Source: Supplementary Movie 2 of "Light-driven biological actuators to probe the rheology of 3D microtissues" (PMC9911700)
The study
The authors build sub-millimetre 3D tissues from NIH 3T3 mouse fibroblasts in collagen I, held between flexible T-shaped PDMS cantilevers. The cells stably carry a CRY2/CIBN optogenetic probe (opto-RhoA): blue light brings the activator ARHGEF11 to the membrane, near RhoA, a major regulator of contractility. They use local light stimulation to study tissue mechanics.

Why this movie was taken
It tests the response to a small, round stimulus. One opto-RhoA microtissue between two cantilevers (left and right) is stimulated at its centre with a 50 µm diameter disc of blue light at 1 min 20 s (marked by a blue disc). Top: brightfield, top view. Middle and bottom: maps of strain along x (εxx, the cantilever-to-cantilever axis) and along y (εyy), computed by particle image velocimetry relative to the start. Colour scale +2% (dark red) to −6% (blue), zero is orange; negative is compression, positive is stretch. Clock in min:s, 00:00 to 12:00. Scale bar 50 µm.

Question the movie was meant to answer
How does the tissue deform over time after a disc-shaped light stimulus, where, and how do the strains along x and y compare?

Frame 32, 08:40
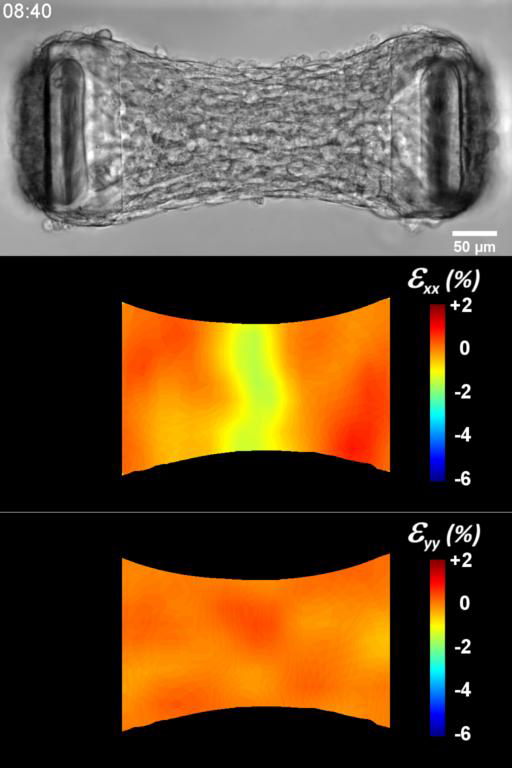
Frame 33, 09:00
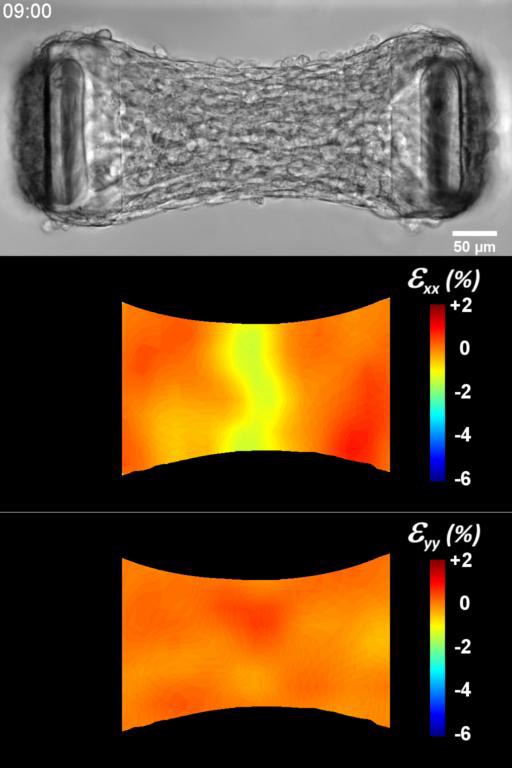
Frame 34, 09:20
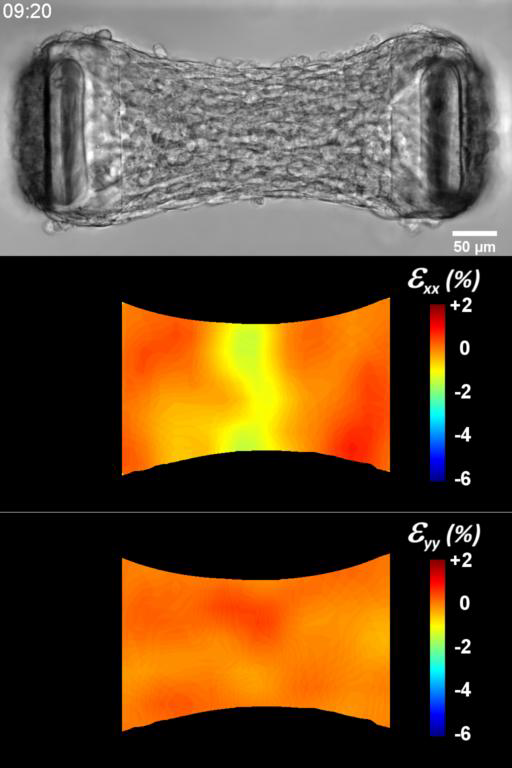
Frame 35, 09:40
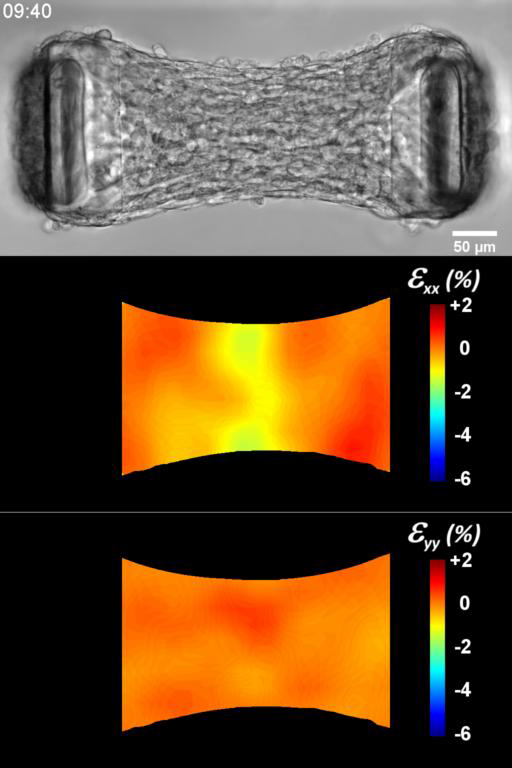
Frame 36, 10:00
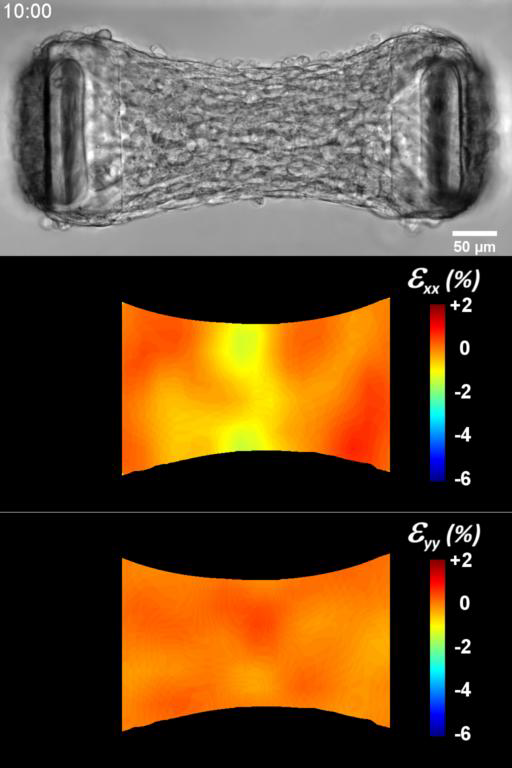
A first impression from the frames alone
The strain pattern inverts: the activated core becomes less compressed than its unlit borders. Seen: the single disc-centred peak flattens into an even band by about 09:00, then splits, leaving separate compressed patches at the upper and lower edges (about 1.0 to 1.2%, locally 1.5%) with a near-zero core between them by 10:20 to 12:00. Established: a uniform linear viscoelastic tissue recovering from one central stimulus keeps its maximum near the source. Inference: the borders differ mechanically (slow or plastic aligned edge bundles), the borders actively tighten, or the stimulated cells end up less contractile than before, for example by depletion or negative feedback on RhoA or myosin. The last option, a local post-stimulus softening, is not considered in the notes.

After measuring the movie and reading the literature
Light-activated centre recovers before the tissue's unlit edges
In one small engineered tissue, the middle that a light pulse made contract returned almost to its starting state within about 11 minutes while the unlit borders beside it stayed about 1% shortened; why this happened is untested, and uneven recovery is the most ordinary explanation.

The two tests that would settle the cause, strain maps of unstimulated tissue and the other disc-lit tissues, are not in the available movies. What follows is one tissue.

A disc of blue light makes the cells in the middle of a fibroblast tissue contract. The core is compressed most, and the unlit borders are dragged with it. The first reader saw this order reverse, and it does, in 1 of 1 core-lit two-cantilever tissue. At 240 s the core is at -3.8% and the borders at -2.1 and -2.8%; they cross near 560 s; at 720 s the core is at -0.26% and the borders at -0.80 and -0.92%. Separate optical flow on the brightfield gave the same order from four reference frames, and the method passed a zero-strain and an edge-strain control.

The reversal is narrower than its title. On the published map the borders relax slowly late on; the core simply comes back faster and stops near its starting length. A similar patch sits in unlit interior tissue to the lower left, and shortening averaged along whole rows is similar in core and borders.

Other movies give no clear repeat, 0 of 5, with a weaker reversal in one, a side disc in a square tissue. A central disc in a square tissue showed none. With borders lit too, no symmetric border lag appeared in three rounds, which weakens intrinsically slow edges. Movie 1 has patchy leftovers of 1-3% about 20 min after light, edge exceeding core at one of four columns. Local unevenness of this size looks ordinary.

Slow drift is possible but weakened. The border spots were at about -0.2% before the response, and half that pace would cover the end state. Yet my flow does not reproduce this contrast, Movie 5 lacks it in three pre-light windows, and the time course is not a steady ramp.

Softening of the lit cells is allowed but poorly supported: small windows show up to 1% stretch beside the disc centre, but the map shows no overshoot and single cells return to baseline force.

The paper uses this experiment for peak anisotropy; Fig. 2 has no late map. Fig. 3's half-tissue compression is still about -0.4% at 23 min. The nearest paper, on recovery of stretched microtissues, maps recovery but has no lit core. The pattern is real here; its cause and generality are untested, and uneven ordinary recovery is the likeliest account.

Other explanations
1. Borders passively dragged by the core and slower to recover (different shell mechanics); about 30%. For: unlit edges compress to 50-70% of the core, reach maximum 20 s earlier and fall to half later (580 and 500 s against 480 s); the paper describes a cellular shell round a sparse collagen core. Against: with edges lit, Movie 5 shows no consistent edge lag; its top edge stays less compressed than the core in 3 of 3 rounds. Missing test: edge and core stimulated in one tissue.
2. Stimulated core ends less contractile (post-stimulus softening); about 12%. For: the core re-extends by 1.9% late while borders stay put, and windows left of the disc centre show +0.2 to +1.05% stretch. Against: the published map stops at -0.26%; the stretch is cell-scale, beside rows of -0.6 and -1.9%; no dip below surroundings in the central-disc Movie 6; single optogenetic cells return to baseline force. Missing test: restimulate the same disc.
3. Borders actively tightening; about 3%. Against: published edge strain relaxes late. My flow has the edges flat, not clearly relaxing, and from 600 to 720 s slightly growing (-1.12 to -1.40, -1.47 to -1.98), within its noise.
4. Colour-scale, smoothing or PIV edge artefact as the whole effect; about 5%. Against: independent flow and synthetic control. For caution: PIV grid 25 µm with 3x3 differentiation, so only about 6 vectors span the roughly 140 µm neck; top-edge image match is weaker (r 0.71-0.78 against 0.96 in the core); sharpness falls 5-11%.

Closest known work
Nearest: PMC7500532 (Walker 2020, opened at passages): fibroblast microtissues with mapped spatial viscoelastic relaxation and recovery and broad time scales; same tissue type, but external stretch and no lit core. PMC9911700 (source, opened): same movie; reports peak pattern and average return, not the inversion. PMC5477492 (Oakes 2017, opened at passages): local RhoA activation in single fibroblasts; flow reverses when light stops, puncta relax to about 1 of 3 µm from origin with two classes of recovery; no myosin density change suggesting a fall below pre-activation level. Same stimulus logic; single cells, no border comparison. PMC9989885 (opened at passages): strain energy of optogenetic single cells returns to baseline with near-perfect precision. PMC5309899 (Valon 2017; abstract only): the original probe. What is left as new: only the order, lit core recovering past its unlit borders, in one tissue. Five searches of PubMed Central titles and abstracts did not show it; that is not proof of absence.

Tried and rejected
Colour-map artefact: rejected by brightfield flow and synthetic control. First colour calibration used a wrong bar extent, redone. Single bad reference frame: rejected, 4 of 4 references agree. Focus change: sharpness falls 5-11%, bottom most; not fully excluded for the bottom edge. Active edge tightening: disfavoured by the map. Pure linear drift from t=0: not sufficient, and not seen in Movie 5's pre-light windows. My brightfield flow on Movie 5 is discarded: it disagrees with the published maps and some frames may carry the stimulus overlay; for the record it gave +1.11/-3.50/-0.32 at frame 40 (again no edge lag). Movie 5 statements rest on decoded colour maps.

